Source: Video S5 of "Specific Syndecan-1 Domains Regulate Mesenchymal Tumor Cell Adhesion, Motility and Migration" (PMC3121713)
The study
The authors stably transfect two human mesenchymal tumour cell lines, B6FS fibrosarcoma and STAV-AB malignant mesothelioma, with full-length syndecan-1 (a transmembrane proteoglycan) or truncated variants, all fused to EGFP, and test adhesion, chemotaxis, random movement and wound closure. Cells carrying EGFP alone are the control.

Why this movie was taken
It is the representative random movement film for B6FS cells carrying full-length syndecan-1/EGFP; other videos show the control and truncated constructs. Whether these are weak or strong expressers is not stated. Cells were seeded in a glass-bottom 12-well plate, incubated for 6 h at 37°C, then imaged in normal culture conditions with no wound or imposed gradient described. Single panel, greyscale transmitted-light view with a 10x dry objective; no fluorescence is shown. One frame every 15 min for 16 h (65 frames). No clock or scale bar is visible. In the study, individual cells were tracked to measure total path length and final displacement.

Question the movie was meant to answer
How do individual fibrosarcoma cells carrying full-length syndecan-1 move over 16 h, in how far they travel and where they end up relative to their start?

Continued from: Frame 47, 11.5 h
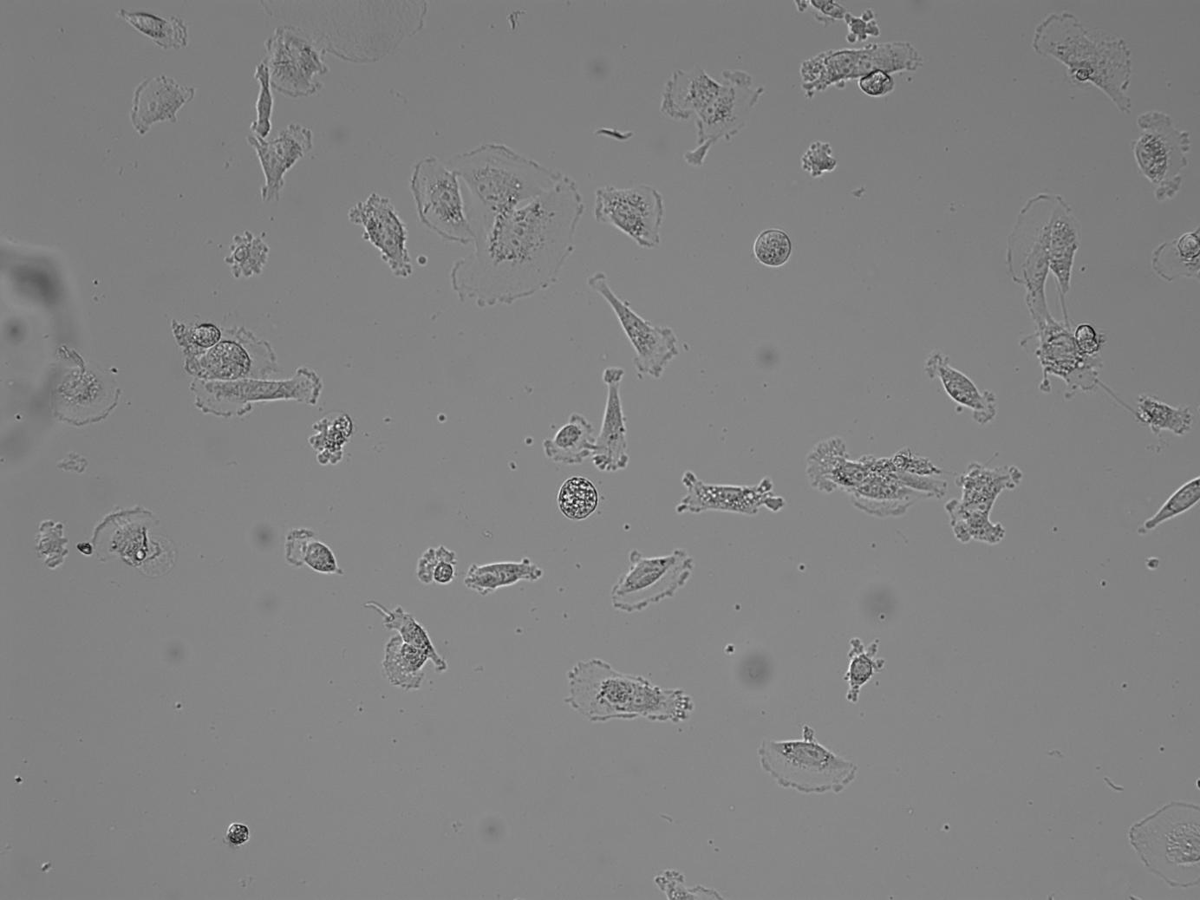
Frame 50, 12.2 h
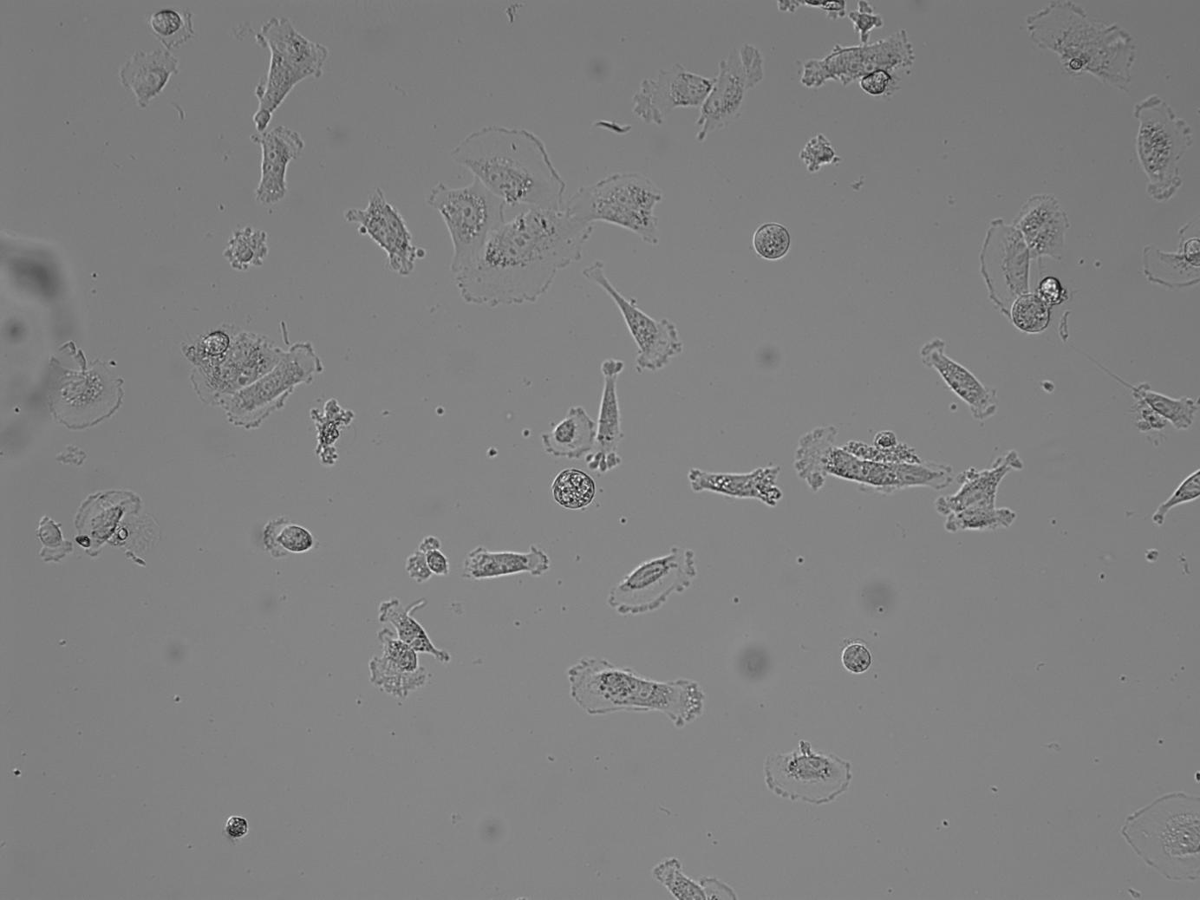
Rounding, probably mitotic, now shows how much of these cells' adhesion and tension sits in thin links. The cell beneath the paired lamellar cells lengthens at 11.8 h, then becomes a large smooth sphere by 12.0 h, still undivided at 12.2 h, with its small refractile companion attached. It leaves a ragged sliver near its former lower edge, and the old strand to its lower neighbour now ends there, still straight across the glass although the cell has let go. The sliver is therefore probably adherent membrane that holds the strand's end. A thin fibre also holds the sphere to the pair above, and by 12.2 h the sphere has shifted toward them as they compact, so they probably pull it.

A small branched cell also draws in its processes and is a sphere at 12.2 h, perhaps entering mitosis.

Contacts form as well as break: a separate cell extends a lamella to the large lamellar cluster, joining it by about 12.2 h, while gaps open among older members. Elsewhere, one broad cell mass resolves into two elongated cells, by division or parting. The lobed clump still does not respread.

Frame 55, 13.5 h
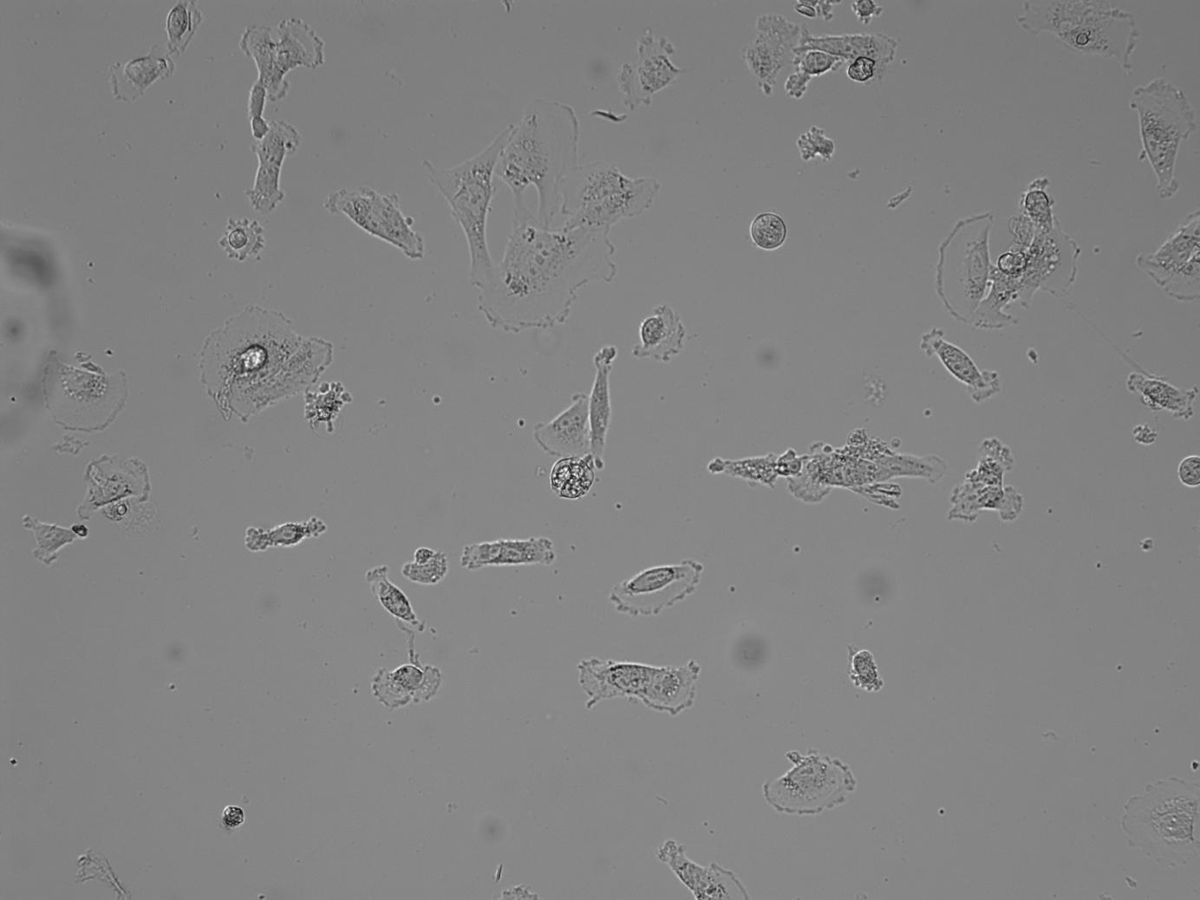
The big sphere beneath the paired lamellar cells was indeed mitotic. It stays round through 12.8 h, is replaced by two compact bodies at 13.0 h and becomes a lobed, spreading patch around its refractile companion by 13.5 h. Rounding thus lasted about an hour, and the daughters regained adhesion within 30 minutes. A smaller isolated sphere also becomes two-lobed at 13.0–13.2 h, but only one ragged body is clear at 13.5 h, so its division is less certain. A spindle cell at the edge rounds between 13.0 and 13.2 h, perhaps entering mitosis.

Partners are also exchanged. One elongated cell leaves its neighbour by 12.8 h and reaches another group by 13.2 h; its front gains a little ground, but most of the shift in its centre comes as its long rear end snaps in between 13.0 and 13.2 h. Elsewhere, two touching cells part by 13.0 h, leaving a thin link, probably a retraction fibre. The tailed cell below the lamellar cluster withdraws its tail between 12.8 and 13.0 h while its body stays put, recoil again. The cluster's members narrow and gaps widen between them, though junctions hold at their ends.

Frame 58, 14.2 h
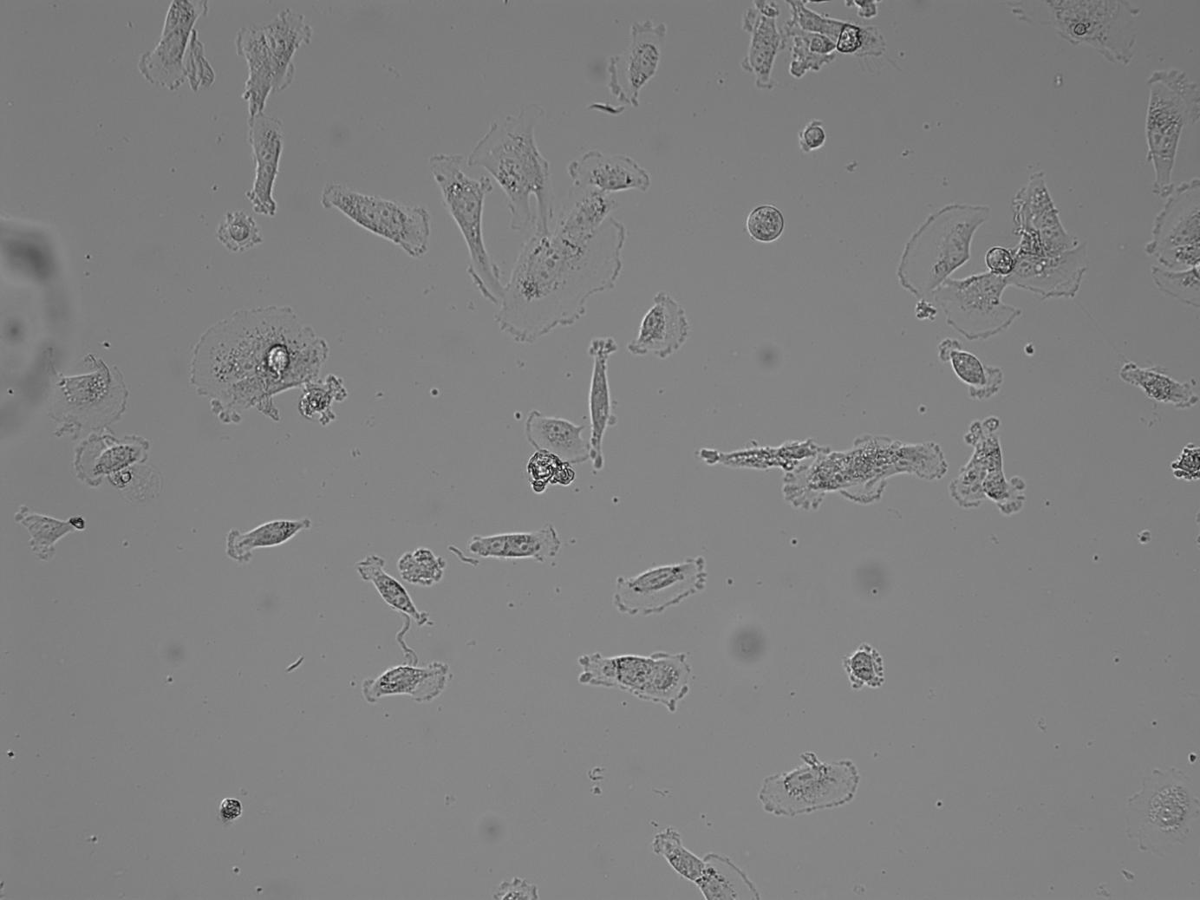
The fibrosarcoma cells continue to leave rounding by different routes. Beneath the paired lamellar cells, a dividing cell's progeny go from a small patch at 13.8 h to a fan at 14.0 h and a broad lamella by 14.2 h, so adhesion and actin-driven spreading recover within 30 minutes; the second daughter is unclear. By contrast, the granular sphere elongates slightly, then breaks into dense lobes at 14.0 h without respreading, which favours death or failed division. The sphere at the edge also turns ragged, but its outcome is not yet clear. Another smooth sphere stays undivided.

In the lamellar cluster, one member narrows and resolves into two bodies by 14.0 h, through division or the parting of overlapping cells. Two elongated cells smooth into spindles with little travel, so axis formation again precedes migration.

A striated fragment briefly bridges two cells at 13.8 h, then is gone. Such drifting material, and the slack strand between the lower pair, weaken my retraction-fibre reading of wavy strands.

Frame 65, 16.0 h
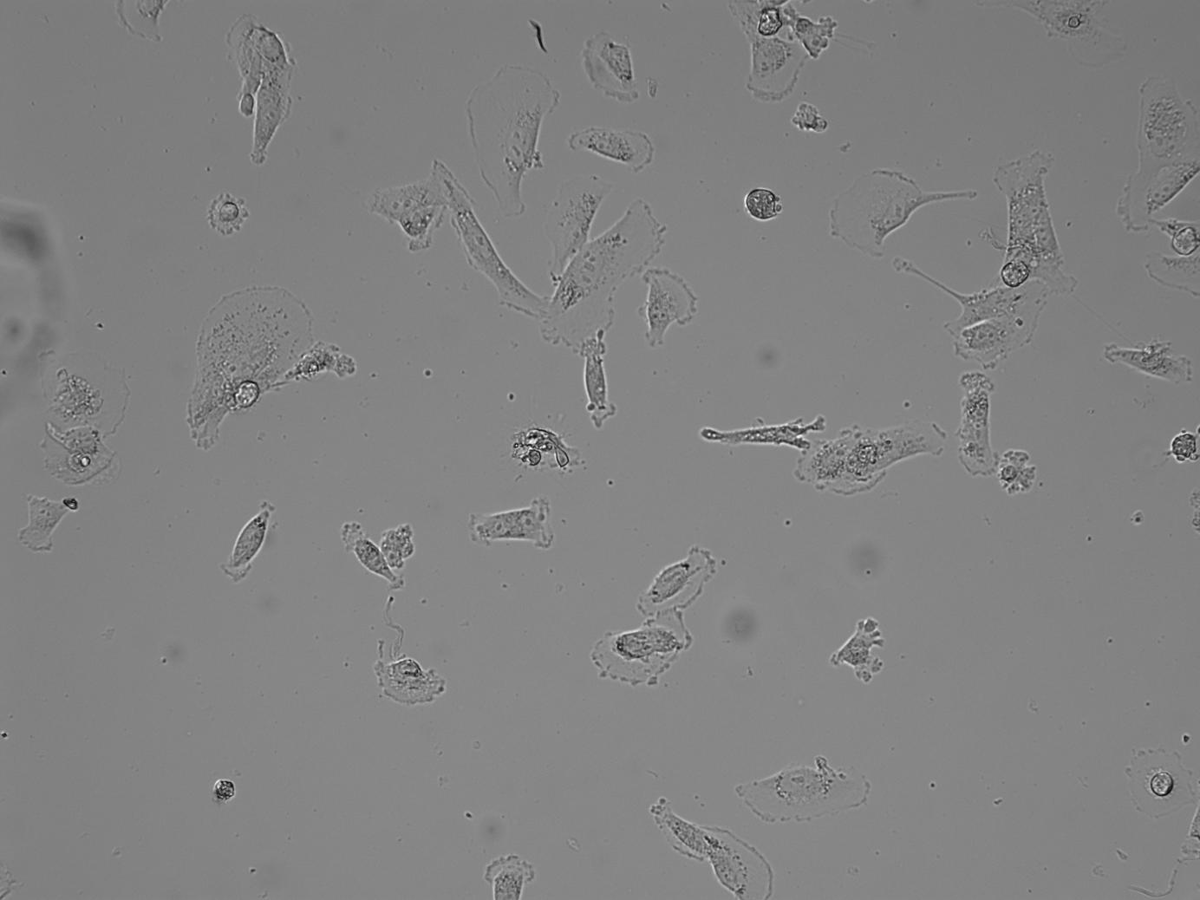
The fibrosarcoma cells end the film still trading contacts, but one cell beside the refractile cell's host now shows real polarised crawling. From 15.0 h it resolves into a fan leading away from its group and a narrow tail trailing toward it, shifting about half a cell length and breaking free by 16.0 h. Its lower neighbour keeps a long, straight process reaching the vacated area, probably a pinned adhesion drawn out as its body moves the other way.

Elsewhere, a long spindle drops its link to the cell beside the lobed clump and touches the lamellar cluster instead. That abandoned cell shrinks onto the clump, by collapse or perhaps engulfment. In the linked pair far from the clump, the trailing cell is drawn alongside its partner within 15 minutes, fast enough to suggest contraction.

The undivided sphere blebs at 15.0 h, turns ragged, then is compact and dense by 15.8 h, favouring failed mitosis or death. The wavy strand stays slack and loses its upper attachment, so it carried little tension.

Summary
The fibrosarcoma cells form a mostly slow, shape-changing population with a few persistent crawlers. Each cell balances protrusion and adhesion against contraction. At 0 h many are compact and fringed with lobes; by 16 h more are broad, elongated or tailed, so attachment and polarity generally increase, though not in every cell. Polarity often appears without travel (5.8–6.2 h), and many fast moves are recoils after an adhesion or cell link gives way (8.2–8.5 h, 9.8–10.0 h, 13.0–13.2 h). The clearest traveller is the tailed cell of the first frame, which crosses five to six round-cell diameters by 5.0 h, then stalls, rounds at 8.5 h and divides at 10.2–10.5 h. Two other cells creep steadily behind a broad lamella: one with a small round body at its rear covers about five diameters in 13.5 h, another three to four between 7 and 15 h. A fan-shaped cell leaves its group at 15.0–16.0 h. Contacts repeatedly form, act as anchors and break; the lamellar cluster grows from 4.0 h and later loosens. Mitosis interrupts paths, for example around 10.2–10.5 h and 13.0 h. Other rounded cells fail to respread and probably die. Syndecan-1 could influence adhesion and contractility, but this film cannot show its contribution.

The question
Partly answered. The whole field, including stationary debris, shifts by roughly four compact-cell diameters over 16 h, so positions must be corrected for it. After correction, 19 isolated cells that could be followed for at least 6 h (median 8 h) had a median path of about 160 pixels, four to five diameters, but a median net displacement of about one diameter; net was about 0.3 of path. Five of the 19 ended more than two diameters from their start. Path is inflated by shape change as well as travel, since the tracks follow each cell's centre. For example, the small ragged cell near the lower broad cell seems to migrate steadily across 0, 4.2, 8.5, 11.5 and 16.0 h, but after correction ends only about one diameter from its start, if it is one cell. Real distances need a scale and exclusion of divisions; cells that touch or divide are under-represented here, and any syndecan-1 effect needs the controls.

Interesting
1. Rear release seems to limit travel: cells stretch, then shorten abruptly (3.5–4.2 h, 8.2–8.5 h), whereas the steady crawlers keep a broad lamella in front and no long tail. Strong rear adhesion may hold the others back. The pattern is fairly certain, the mechanism is not. Image paxillin and traction forces at shorter intervals, with mild ROCK inhibition, in control, full-length and truncated lines.

2. Rounding has variable outcomes. Some spheres divide after about 0.5–1.5 h, while one stays smooth and undivided for about 5 h (9.8–14.8 h), then blebs and is dense by 15.8 h, suggesting mitotic arrest or death. In at least two divisions the round daughters soon share one outline (by 3.5 h and 11.0 h), which could be failed cytokinesis or close overlap. Follow H2B, a membrane dye and a caspase reporter alongside EGFP intensity.

3. Small refractile cells ride on or against spread hosts, and one leaves its host by 8.2 h and returns by 9.0 h. This suggests reversible adhesion rather than lasting engulfment, with moderate confidence for that pair. Confocal imaging with membrane dyes, plus cadherin blocking or heparan sulfate removal, could test it.

